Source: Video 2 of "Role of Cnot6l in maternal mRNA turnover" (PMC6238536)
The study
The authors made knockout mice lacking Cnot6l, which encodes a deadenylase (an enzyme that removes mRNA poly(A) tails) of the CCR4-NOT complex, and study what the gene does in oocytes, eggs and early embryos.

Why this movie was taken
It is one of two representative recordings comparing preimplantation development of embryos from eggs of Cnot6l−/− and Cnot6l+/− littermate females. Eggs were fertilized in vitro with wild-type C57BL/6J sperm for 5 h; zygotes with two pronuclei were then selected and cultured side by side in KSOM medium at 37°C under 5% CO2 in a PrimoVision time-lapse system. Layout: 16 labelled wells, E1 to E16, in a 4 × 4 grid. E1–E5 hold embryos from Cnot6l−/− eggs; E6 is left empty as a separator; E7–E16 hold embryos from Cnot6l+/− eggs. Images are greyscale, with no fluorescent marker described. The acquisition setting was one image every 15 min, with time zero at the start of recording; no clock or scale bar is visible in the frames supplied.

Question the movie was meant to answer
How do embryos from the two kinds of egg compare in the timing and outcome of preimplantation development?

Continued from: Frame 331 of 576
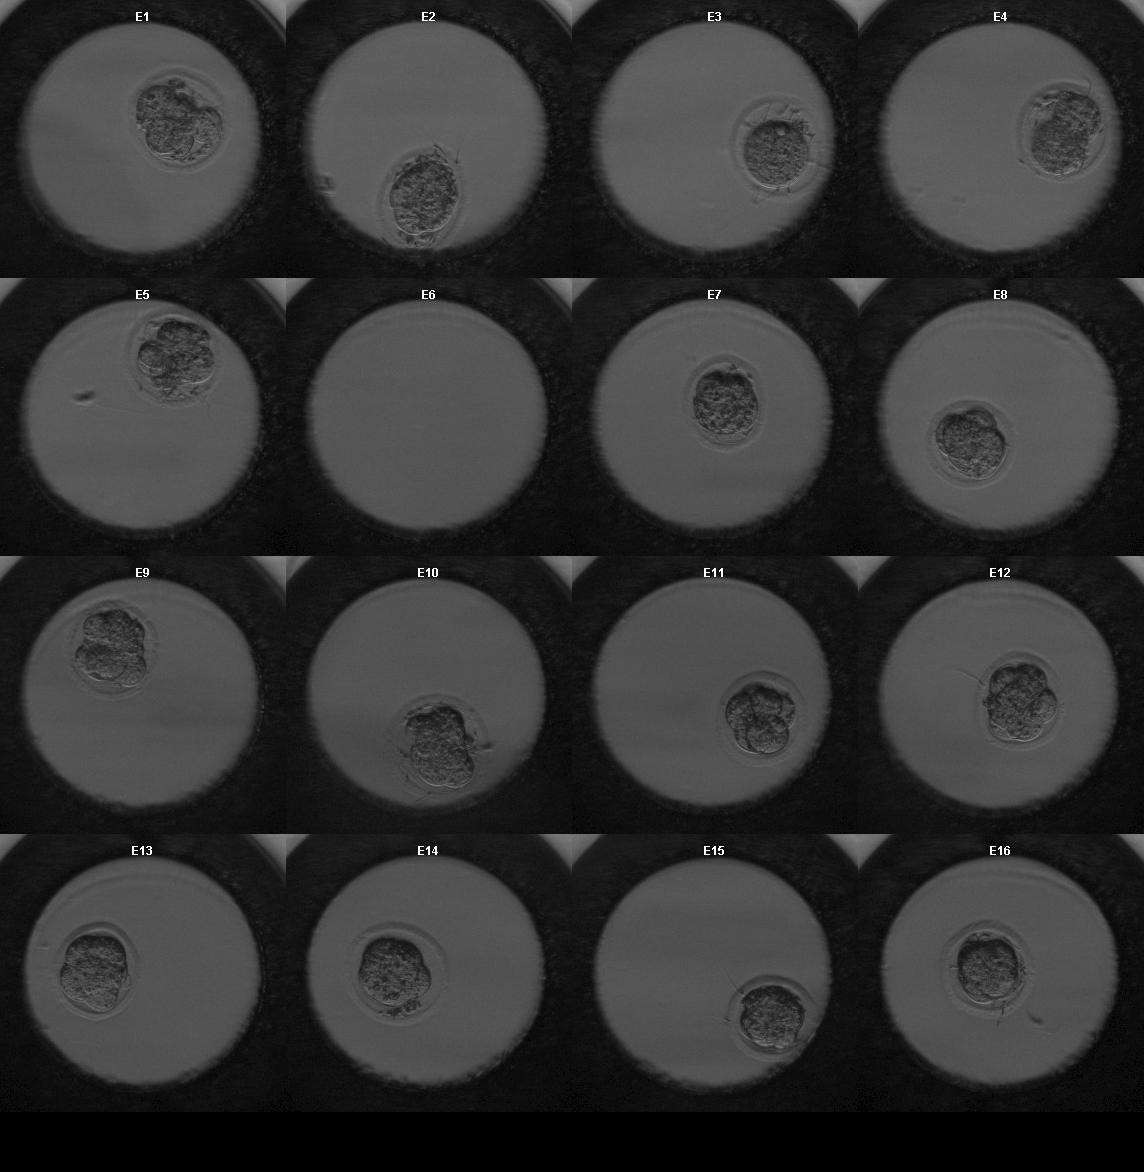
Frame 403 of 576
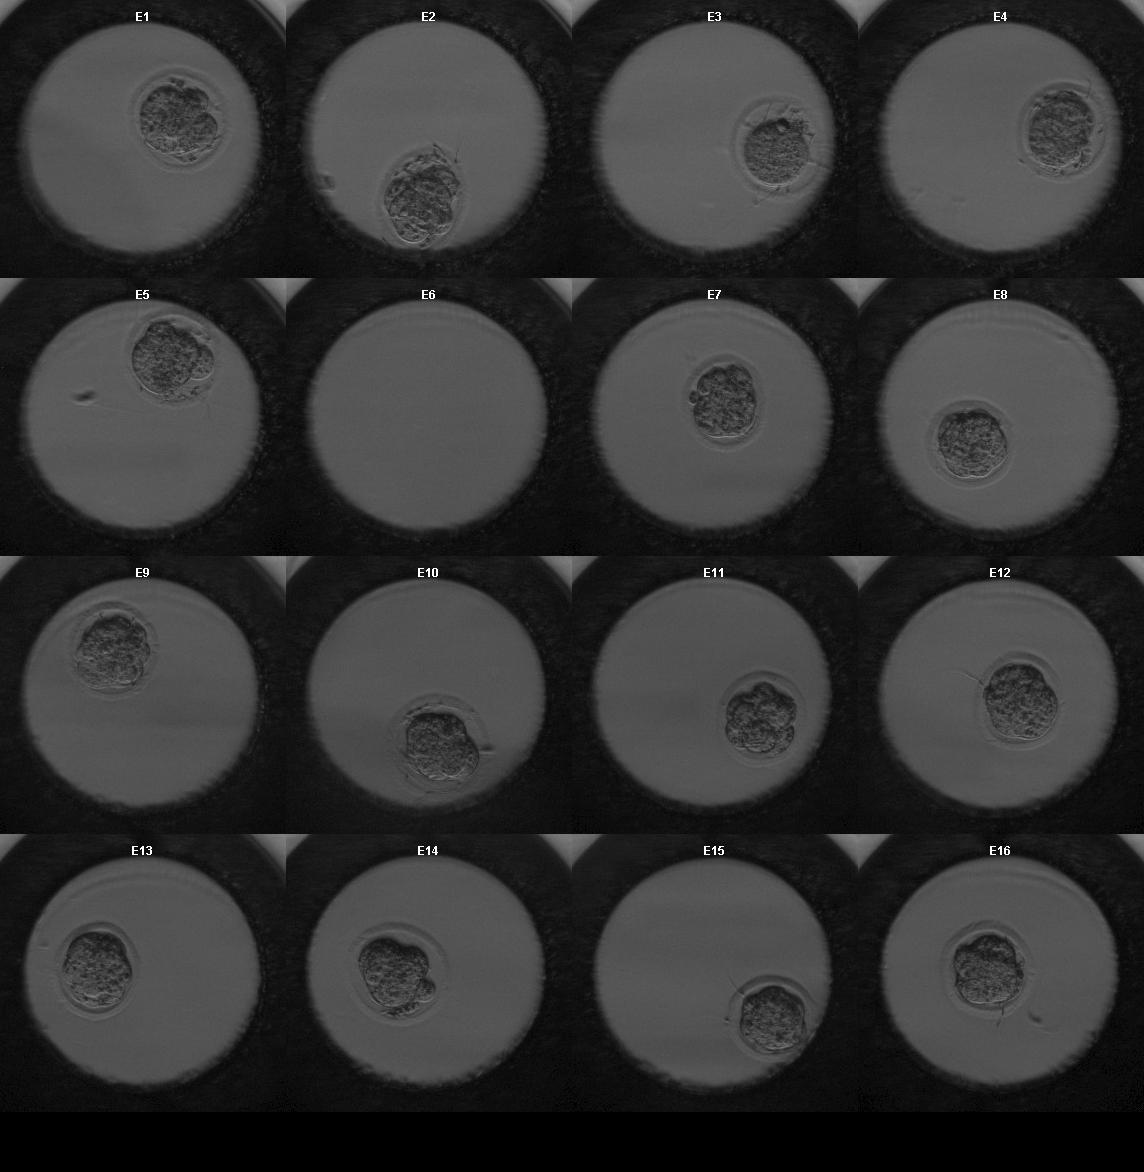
The lagging embryos catch up in compaction, and the compacted morulae prove dynamic. E8 and E9 smooth by about 87 h, E12 loses its lobes by 97.5 h, E10 tightens, and E11 goes from a few distinct cells at 91.5–94.5 h to a more cellular cluster. Compaction also loosens reversibly: E10 pushes out a rounded cell or lobe at 85.5 h and E14 at 88.5 h, each drawn back within about three hours, E8 bulges briefly at 87.75 and 90.75 h, and E14 becomes lobed again from about 95 h. Cells rounding up for mitosis, with weakened contacts, could explain this; uneven cortical tension or incomplete adhesion could too.

Among *Cnot6l−/−*-derived embryos, E1 forms a rounder mass but is notched again at 100.5 h, E2 gains many internal contours, and E5 rounds, then bulges. E4's two daughters flatten against each other until no boundary shows, without a further division, and E3 stays undivided.

No embryo shows a clear blastocoel more than 105 h after insemination, taking 15 min per frame, whereas other IVF cultures reach the blastocyst at about 82–84 h (PMC10646084). A slow culture or a shorter true interval would affect both groups alike, and cavity formation cannot yet separate them.

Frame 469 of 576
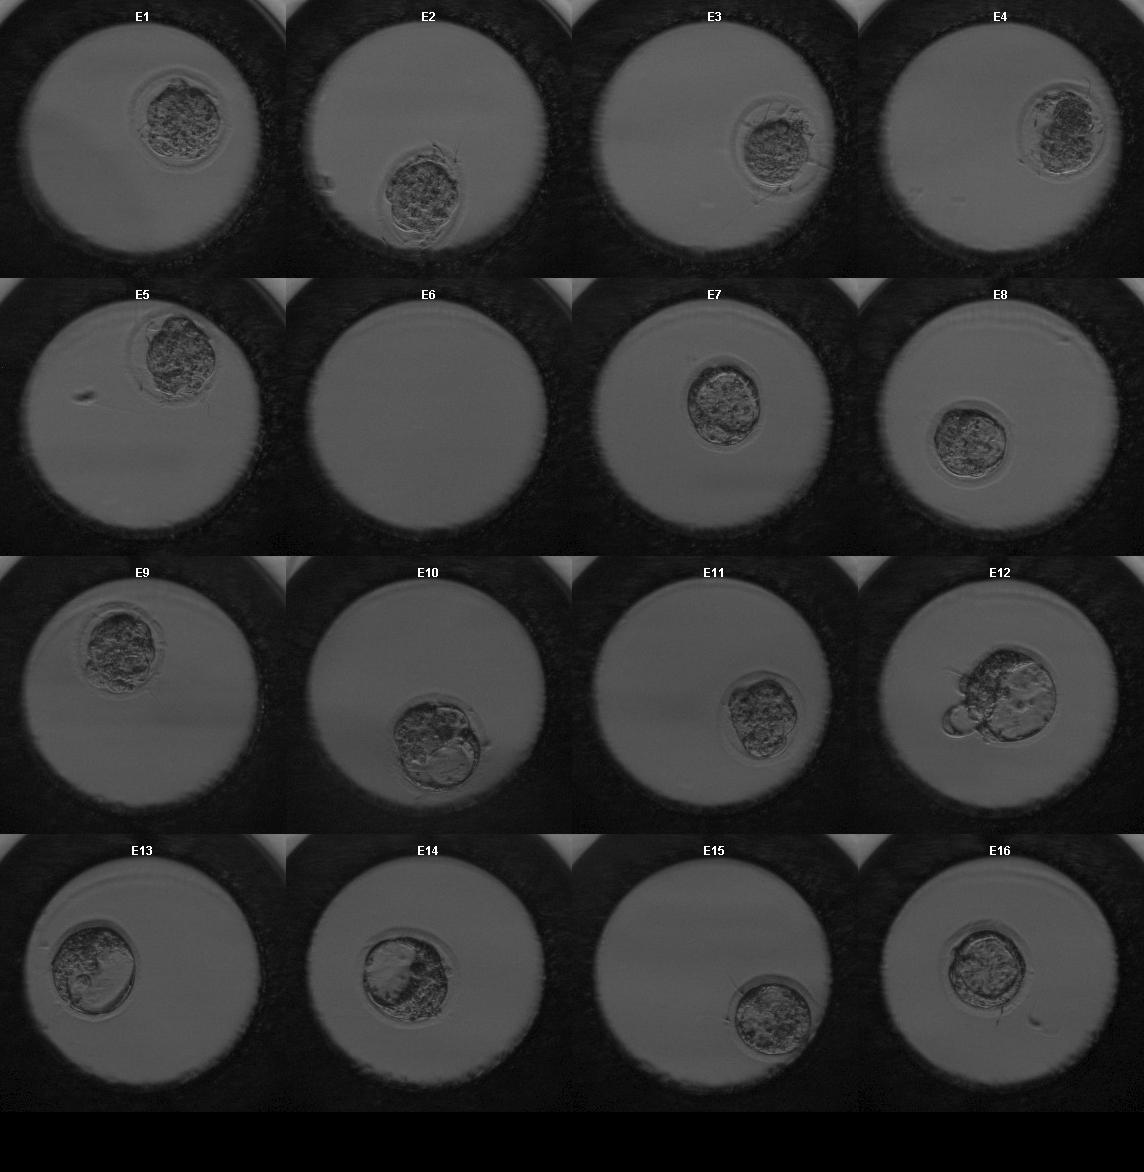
The first embryos become blastocysts. Outer cells sealed by tight junctions normally pump sodium inward with Na⁺/K⁺-ATPase; water follows and opens the blastocoel. E13 shows a small pocket by 106 h and a clear cavity by 108.75 h, when E14 also has one. E12 holds several pockets until 111.5 h but one large cavity by 113 h, as if they coalesced; E10's cavity is clear by then too. E16 shows a pale, rounded cavity from about 113 h and E7 by 116.5 h; E8 and E15 remain uncertain.

E14 swells until 114.25 h, then shrinks by 117 h with its cavity retained. Transient leakage through trophectoderm junctions is a likely cause. E12 pushes a vesicle-like protrusion outside its zona from about 115.75 h, probably herniation through a breach at the start of hatching.

No *Cnot6l−/−*-derived embryo has a clear cavity. E1, E2 and E5 are compact and E3 is unchanged. E4 rounds apart into two masses by about 106 h, briefly shows a third at 109–111 h, then is left with two dark, unequal ones; a failed second cleavage or fragmentation could produce this. The group's lag fits a maternal effect, but E9 and E11 also lack cavities.

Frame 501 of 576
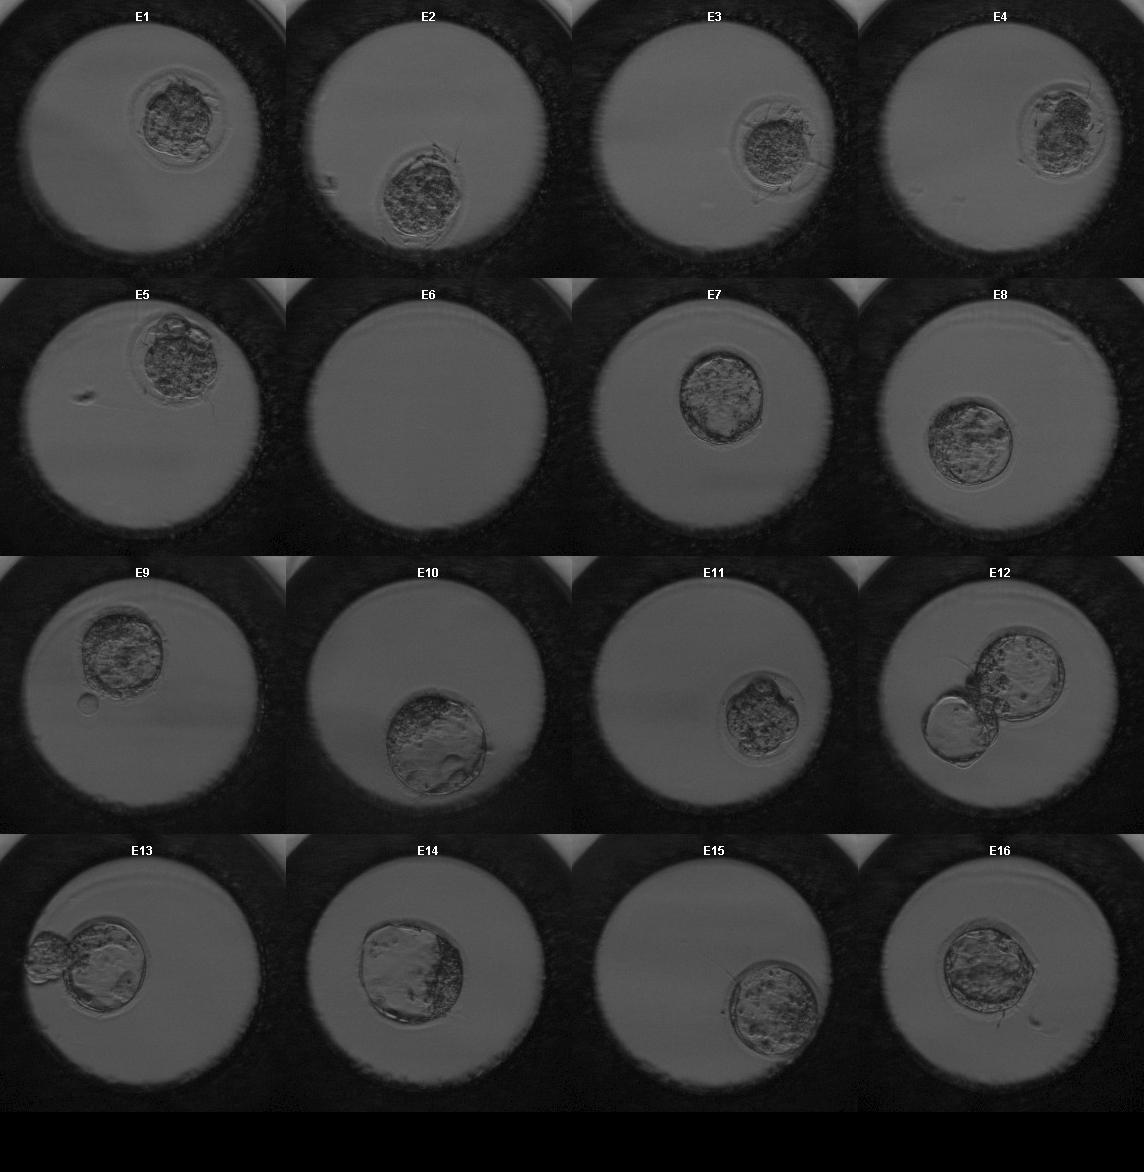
Fluid pumping by the trophectoderm is now enlarging the blastocysts and helping to drive hatching. E10 and E14 expand until the cavity fills most of the embryo, with the darker inner cell mass probably pressed to one side. E12's protrusion shrinks, then swells from 121 h into a clear sac joined through a narrow neck, suggesting that pressurised trophectoderm is passing through a small zona breach. E13 herniates from 118.25 h, but its protruding part is lobed and cellular. Proteases normally weaken the zona alongside this pressure.

E7 swells with a small bleb at 122.25 h, shrinks by 123.75 h and refills by 125 h, as a transient leak followed by resealing would produce. E9 shows a pocket by 121 h and later fills its zona, with a vesicle outside at 125 h. E8, E15 and E16 also enlarge, probably around cavities.

E11 alone among heterozygote-derived embryos stays notched without a clear cavity. None of E1–E5 has a definite one; E5's pale bulges could be early cavitation or excluded cells. The groups now separate more clearly, supporting a maternal delay, though five embryos remain few.

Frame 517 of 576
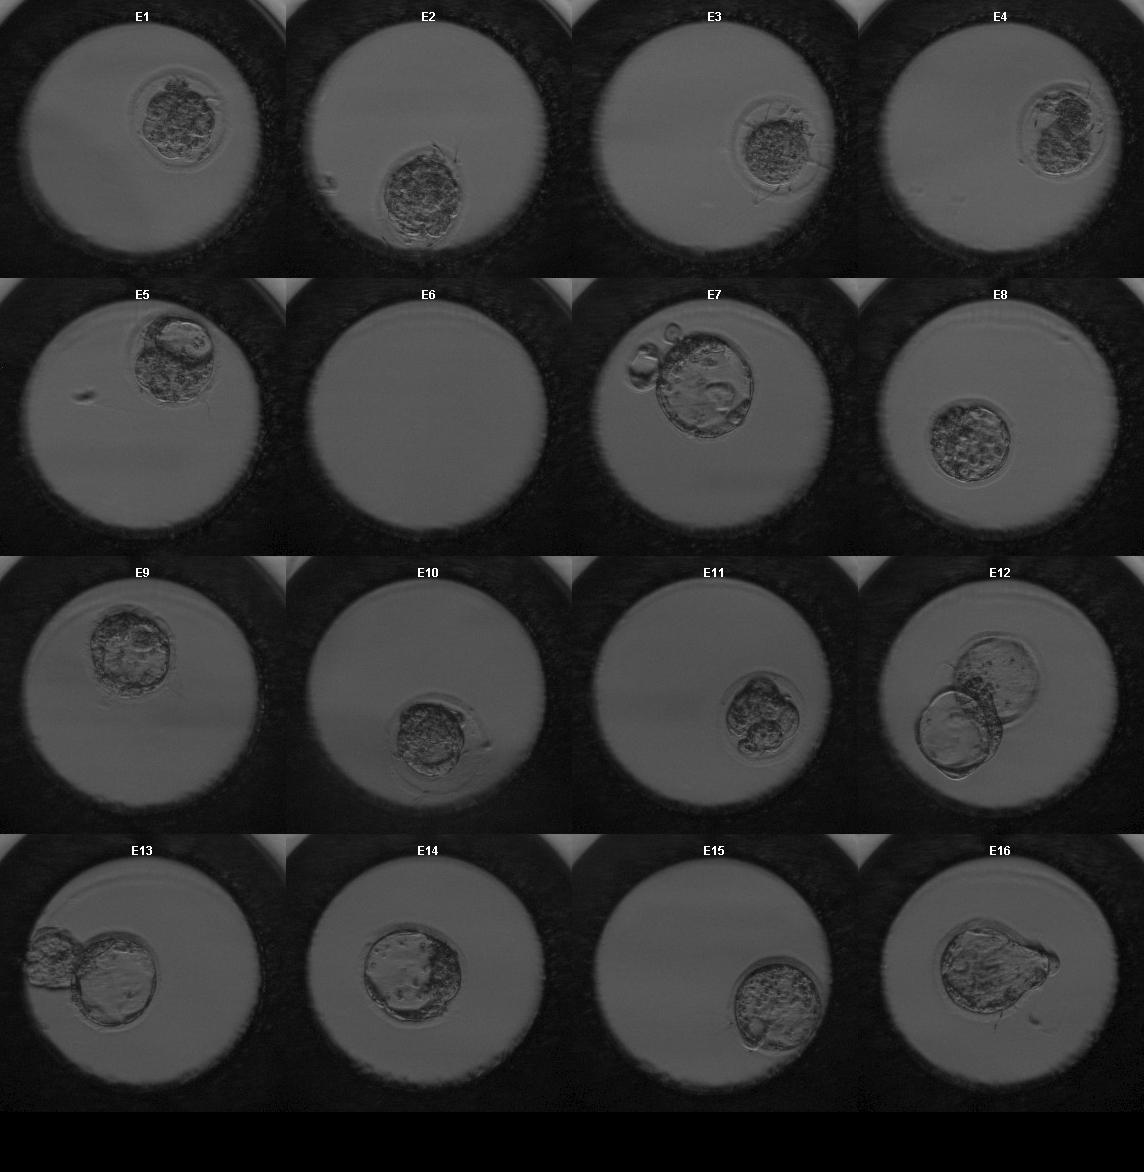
Blastocysts are inflating, leaking and hatching at once. E10 collapses between 126.25 and 127 h, leaving a compact mass inside a still-stretched zona, and has not refilled by 129 h. E14 shrinks by 128.5 h with its cavity retained. E15 pushes out a bleb from about 126.75 h, loses both bleb and volume at 127.75 h, and has swollen again by 129 h. E8 loses about 15% of its outline by 125.5 h and regains it only slowly, so it probably holds a leaky cavity. Sudden loss followed by slower recovery fits trophectoderm leaking, resealing and pumping fluid back.

Pressure also pushes cells outward. E16 forms a conical protrusion from 125.75 h, and E7 blebs at several points while its cavity enlarges, suggesting more than one zona breach. E12's outer sac grows, with dark cells gathered at the neck, as gradual passage through a narrow opening would produce.

Slower embryos progress too: E9's pocket sharpens and E11 gains pale compartments. From *Cnot6l−/−* eggs, E5's pale region enlarges into a rounded pocket, making cavitation likelier than my alternative of excluded cells. E1 and E2 still lack clear cavities, so the difference looks partly like delay.

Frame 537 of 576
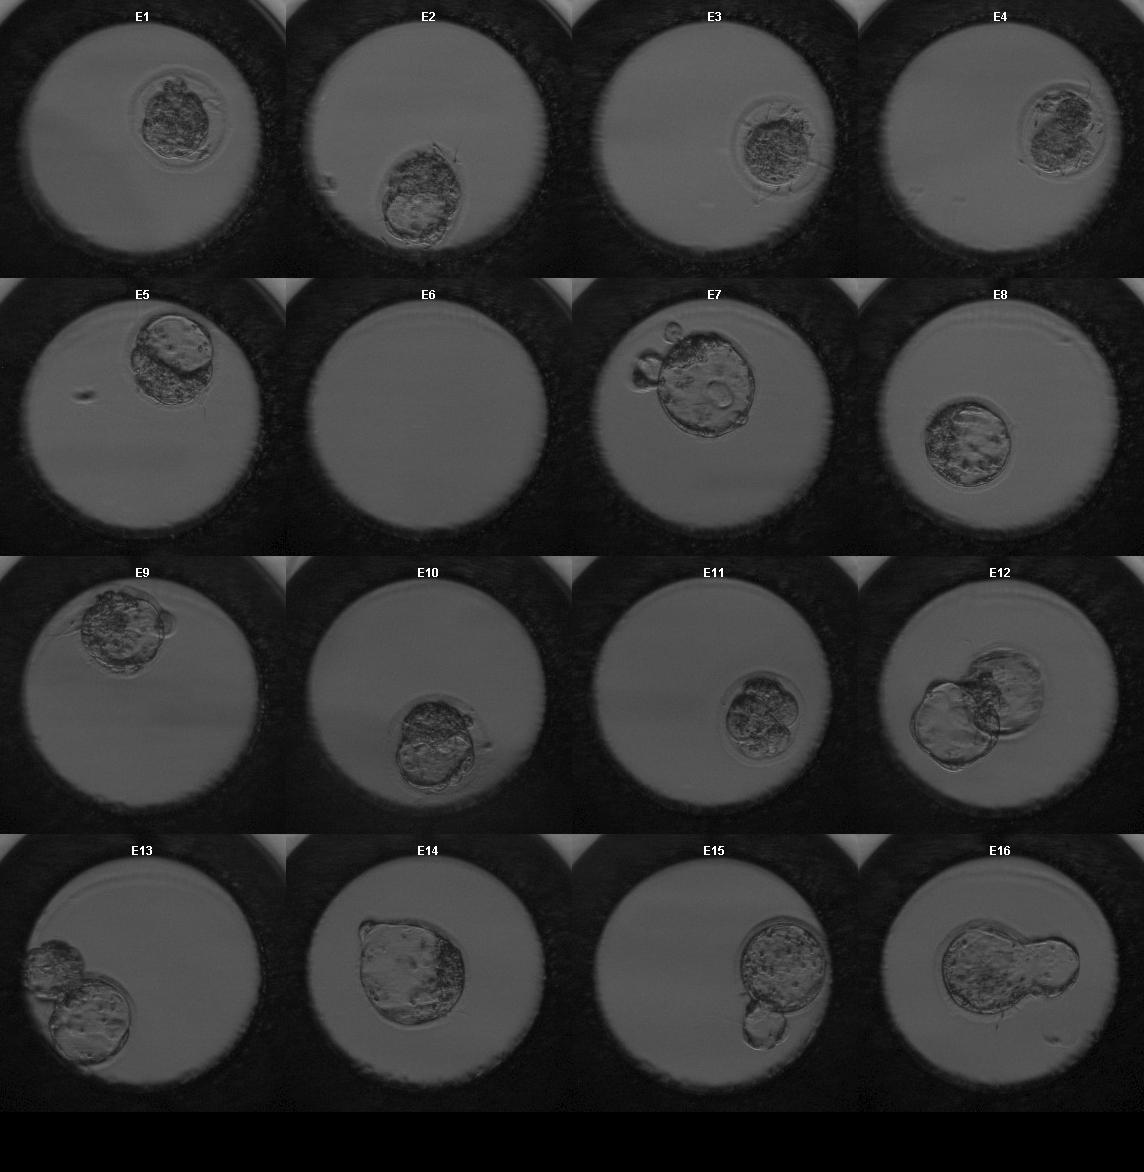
Embryos from *Cnot6l−/−* eggs are now making blastocysts too. E2 opens a pale pocket by about 129.75 h that fills its lower part by 134 h, and E5's cavity expands to nearly half the embryo with a sharp, smooth border, confirming cavitation. Both evidently have an epithelium tight enough to hold pumped fluid, so their difference from E7–E16 is mostly timing. E1 stays compact and E3 and E4 do not advance, so the group also includes failures. Heterozygote-derived E11 still lacks one clear cavity, so the groups continue to overlap.

Among the others, E10 begins refilling at about 132 h, some five hours after its collapse, and E8's cavity becomes clear. E14 re-expands and pushes out a corner, while E16's cone becomes a round bulb on a neck. E15 herniates again from about 129.5 h, draws back by 131.5 h, then protrudes further, as fluctuating cavity pressure would produce. E9 inflates by 129.75 h, then crumples abruptly at 130.5 h as a bleb appears, suggesting leakage around a zona breach.

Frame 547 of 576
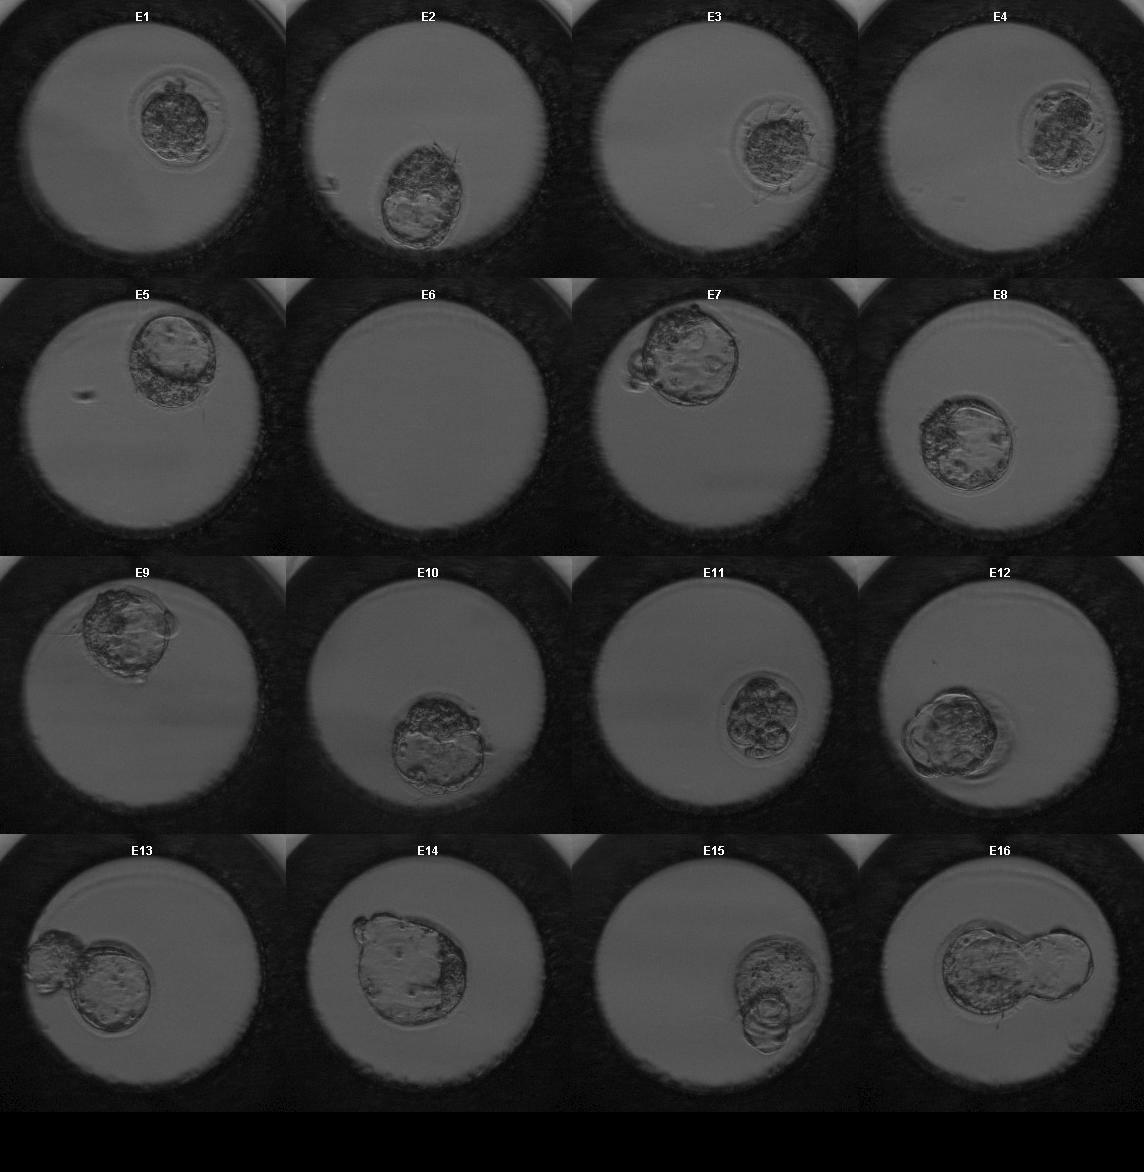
Cavity pressure and passage through the zona are bringing the heterozygote-derived embryos out of their shells. In E12, the dark cells gathered at the neck, probably including inner cell mass, join the outer part from about 135.25 h, while the zona behind looks increasingly empty. Hatching is therefore well advanced, but by 136.5 h embryo and shell overlap, so complete release is uncertain. E16's bulb grows on a broader neck as more trophectoderm emerges.

E7 swells and its side bleb enlarges until 135.75 h, then both shrink by 136 h as the embryo shifts. Such rapid loss fits trophectoderm leakage better than rolling alone. E10's cavity keeps refilling and E9 recovers a fuller outline, so their epithelia have probably resealed. E13 and E15 mainly reorient around their protrusions.

Among *Cnot6l−/−*-derived embryos, E5's cavity expands slightly and E2 retains its cavity, but neither herniates. E1 remains compact, and E3 and E4 do not advance. E11 becomes more lobed, its pale compartments sharpening into separately rounded bodies that never merge. Cells losing their tight packing could look like this, as could vacuoles or separate small lumens; either way it still holds no single blastocoel, preserving the overlap between groups.

